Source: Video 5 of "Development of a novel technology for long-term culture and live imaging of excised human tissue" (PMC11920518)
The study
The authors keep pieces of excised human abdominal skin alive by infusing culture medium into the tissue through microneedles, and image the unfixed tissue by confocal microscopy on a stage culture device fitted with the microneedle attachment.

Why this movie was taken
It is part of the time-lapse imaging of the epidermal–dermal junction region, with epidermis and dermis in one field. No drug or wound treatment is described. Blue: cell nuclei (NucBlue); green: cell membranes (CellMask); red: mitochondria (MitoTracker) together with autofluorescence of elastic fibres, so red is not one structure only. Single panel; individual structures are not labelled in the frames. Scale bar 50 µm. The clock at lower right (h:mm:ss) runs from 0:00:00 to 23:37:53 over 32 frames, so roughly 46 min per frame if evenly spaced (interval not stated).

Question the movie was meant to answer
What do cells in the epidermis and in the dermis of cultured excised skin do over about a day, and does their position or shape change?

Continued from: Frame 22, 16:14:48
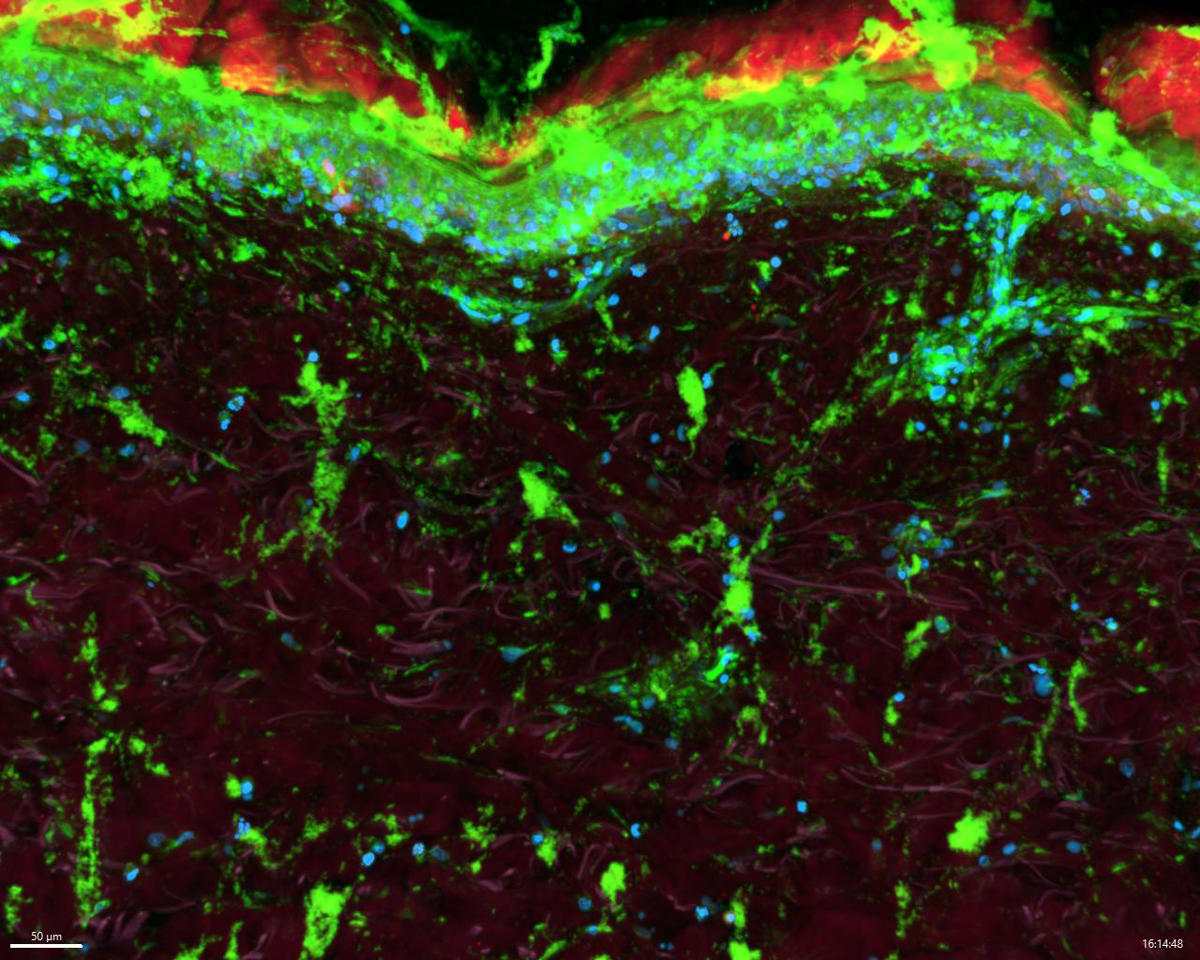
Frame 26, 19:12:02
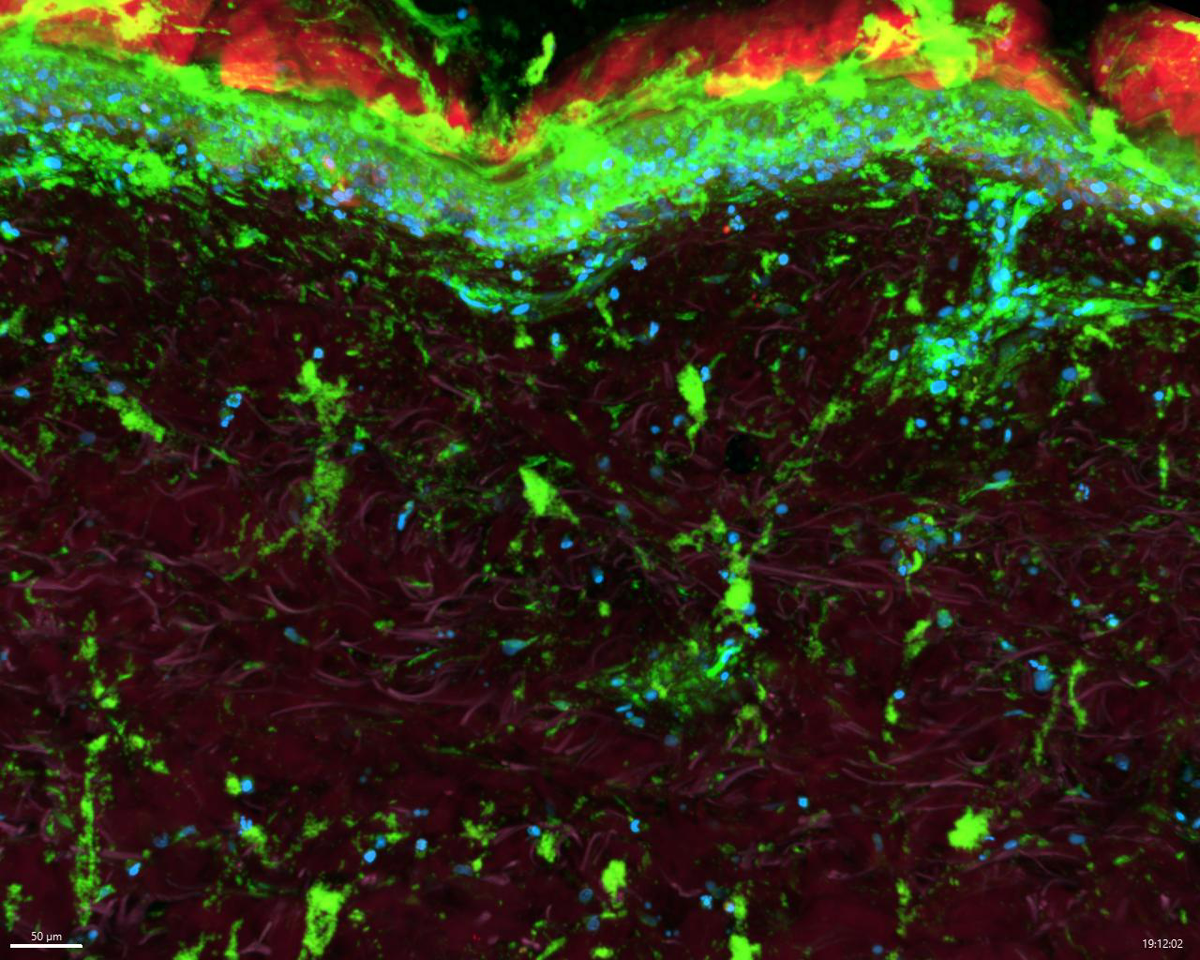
A few dermal cells are still mobile and changing shape after 19 hours, while most have settled. Below the branched membrane-rich strand, an oval nucleus stretched gradually to almost twice its length and narrowed without travelling far, with membrane-dye signal at one end. This fits a cell wedging into a gap between collagen bundles, where the nucleus is the stiffest part to pass. Rotation into view could contribute, and no chromosome separation points to division.

Beside a membrane-rich clump nearby, a pale nucleus hardly moved at first. It may then have gone around the clump to its epidermal side, at about 0.9 µm/min; the link is uncertain. That net rate is slower than most T cells in inflamed mouse dermis, where averages above 2 µm/min are common (PMC7393769), but images 44 minutes apart hide detours and stops.

The cell with the segmented nucleus stopped beside its small, divided neighbour and kept its ring of lobes; no engulfment is visible. Beside the thick membrane-rich column in the mid-dermis, another nucleus became small, bright and divided. The mid-dermal cluster shuffles without dispersing. Keratinocyte layering and the probable fibroblast hold. The vessel-like cord moved about 6 µm further toward the surface, and more wavy elastic fibres have become visible.

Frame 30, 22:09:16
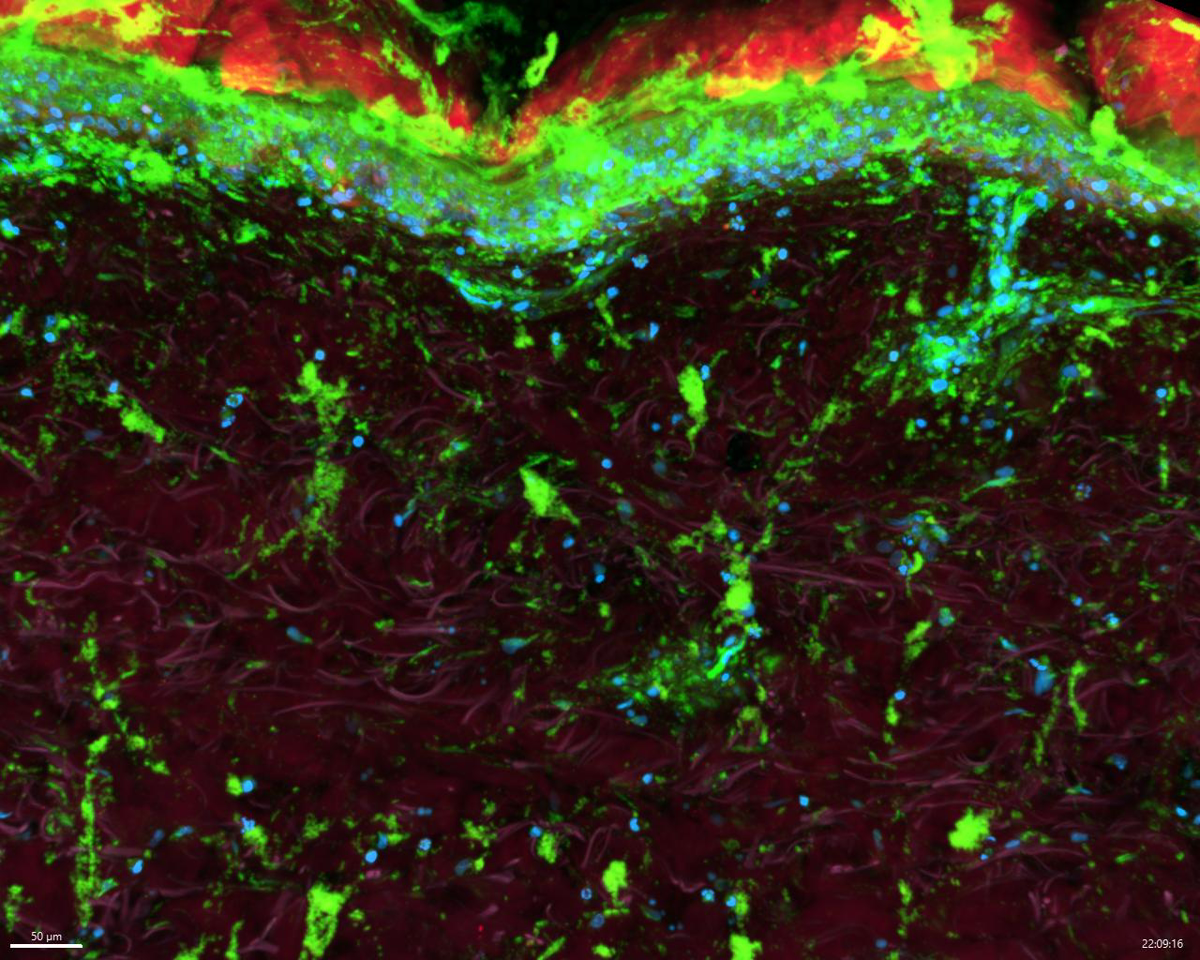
Most dermal cells have stopped moving, and the changes that remain are largely in nuclear shape. After correction for tissue drift, more than nine in ten dermal nuclei now shift less than 3 µm between images. Below the branched membrane-rich strand, the stretched nucleus shortened into a compact, rounder body within about 45 minutes, leaving a thin membrane-rich tail, and then barely moved. Recoil after squeezing through a matrix gap would fit. A second nucleus beside the strand stayed almost in place, then became small, round and bright in the last 45 minutes. Rounding of a living cell, chromatin condensation or entry into focus could explain it.

Within the mid-dermal cluster, a compact nucleus in several bright pieces appeared among the paler nuclei from about 20:40, so at least one cell there is probably dying, or a lobed cell has come into view.

Just beneath the epidermis, one of two neighbouring nuclei may have jumped about 22 µm along the junction in one 45-minute step and then paused, consistent with leukocyte stop-and-go crawling; another cell entering the plane could look the same.

The segmented nucleus and its divided neighbour stayed together without merging, so engulfment remains unsupported. The vessel-like cord and keratinocyte layers hold.

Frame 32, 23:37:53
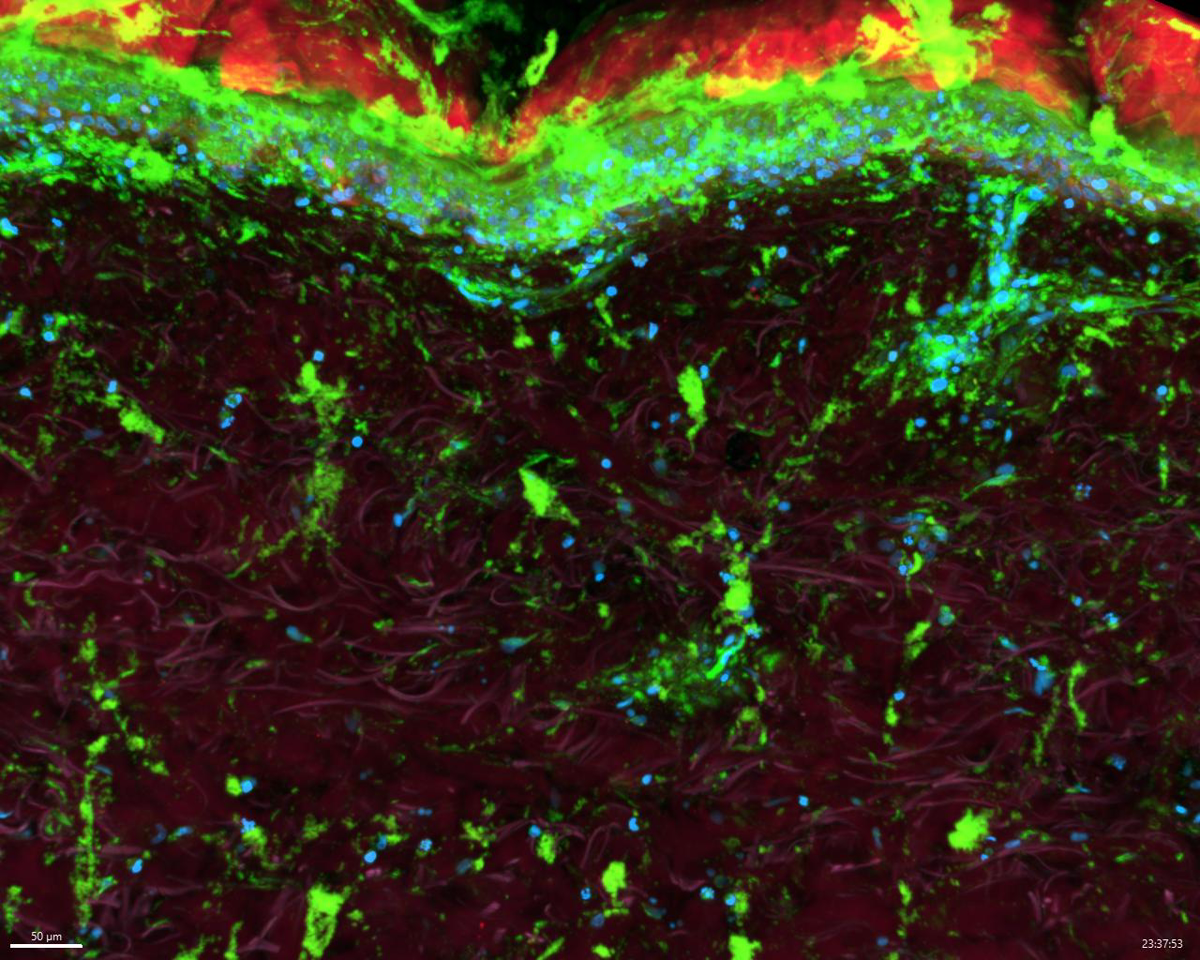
Dermal movement has nearly ceased, and the skin ends the day with its architecture intact but with several dermal nuclei in pieces. About nine in ten dermal nuclei shift less than 3 µm between images, as in the preceding hour or so. The mid-dermal cluster and nuclei around the branched membrane-rich strand barely changed, and nuclei beneath the epidermis did not jump again. Because the quiet began before this interval and compares images equally spaced in time, a short interval alone does not explain it. Leukocytes normally pause between bursts of crawling, but stillness in so many places fits failing energy supply or loss of viability at least as well.

The fragmented nuclei beneath the epidermis, below the vessel-like cord and in the mid-dermal cluster keep their pieces in place, as expected of dead cells that have not been cleared. The segmented nucleus and its divided neighbour remain paired, without visible engulfment. The small, bright nucleus beside the strand has not re-extended, so condensation remains possible, though a quiet, living cell would look similar.

Keratinocytes keep their layers, and the vessel-like cord, probable fibroblast and elastic fibres hold their places. A faint basal MitoTracker-channel patch persists, but stable structure alone cannot prove that cells remain healthy.

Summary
Excised skin here depends on infused medium instead of blood. Keratinocytes form a layered barrier over a dermis of collagen and elastic fibres, in which fibroblasts and vessel cells are anchored while leukocytes can crawl. At 0:00:00 the epidermis was continuous, and MitoTracker-channel signal was strong in basal patches. By 3:41:33 those patches had weakened, compact nuclei had gathered around a membrane-rich clump in the mid-dermis, and the central deep dermis had slid about 25-30 µm away from the epidermis. From 6:38:47 onward the vessel-like cord and superficial dermis moved some 20-25 µm toward the surface, while the cornified layer thickened. The dermis therefore stretched in depth, probably by swelling or relaxing, although a shift of the optical plane could contribute. The cluster rearranged without dispersing. Single nuclei elsewhere condensed or broke into pieces: beneath the epidermis by 9:36:01, below the cord between 9:36:01 and 16:14:48, and within the cluster by 22:09:16. Dermal movement declined, and little moved after 20:40. Keratinocyte layering lasted throughout, but basal MitoTracker-channel signal had nearly gone, so tissue structure was preserved more clearly than cell health was.

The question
The movie answers partly. Keratinocytes kept their layers, with no evident sheet migration or breakdown, as 0:00:00, 12:33:15 and 23:37:53 show; the nucleated layer kept nearly the same thickness, but crowding prevents tracking of single keratinocytes. In the dermis, some cells changed position and nuclear shape while most stayed with the matrix. The gathering between 0:00:00 and 3:41:33 and the nuclear stretching up to 19:12:02, reversed by 22:09:16, are the best evidence for active cells, because landmarks close by did not move in the same way. Movement must be judged against such neighbours, since the tissue itself shifted by tens of micrometres. The share of dermal nuclei that stayed within 3 µm between images rose from about 60-70% in the first hours to more than 90% near the end; tissue stretching probably lowers the early values. Images 44 minutes apart, with one 89-minute gap after 13:17:34, possible changes in optical plane and the lack of cell-type markers leave individual paths, identities and speeds uncertain. Nuclei report shape better than the membrane dye, which does not outline whole dermal cells. Viability at the end is unproven, and the fragmented nuclei suggest that some dermal cells died.

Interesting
1. Compact nuclei stayed around one membrane-rich clump from 3:41:33 onward. This could be a leukocyte contact site or a response to debris, and at least one nucleus there was in pieces by 22:09:16. I am fairly sure of the persistence, but unsure of the cause. Faster three-dimensional imaging with live CD3, HLA-DR and CD31 labels would test it.

2. Several dermal nuclei became segmented in place. The nucleus beneath the epidermis and the one below the cord condensed or divided step by step, stayed still and kept their pieces to the end, so I favour apoptosis for them with moderate confidence. The segmented cell that moved up to 16:14:48 could instead be a living granulocyte, with low confidence. A live caspase-3/7 reporter, annexin V and CD15 staining would separate these.

3. Basal MitoTracker-channel signal faded, mostly in the first seven hours, while the cornified layer became thicker and brighter in this channel and more elastic fibres became visible. Keratinocytes may be losing mitochondrial polarization. Corneocytes may be taking up water and dye; parts of the cornified layer are known to swell in water (PMC11096370). Fibres may come into view as the tissue stretches or its autofluorescence rises. The opposite trends are clear, but the causes are uncertain. Unstained controls, fresh dye added at 24 hours, TMRM with FCCP and varied surface humidity would test them.

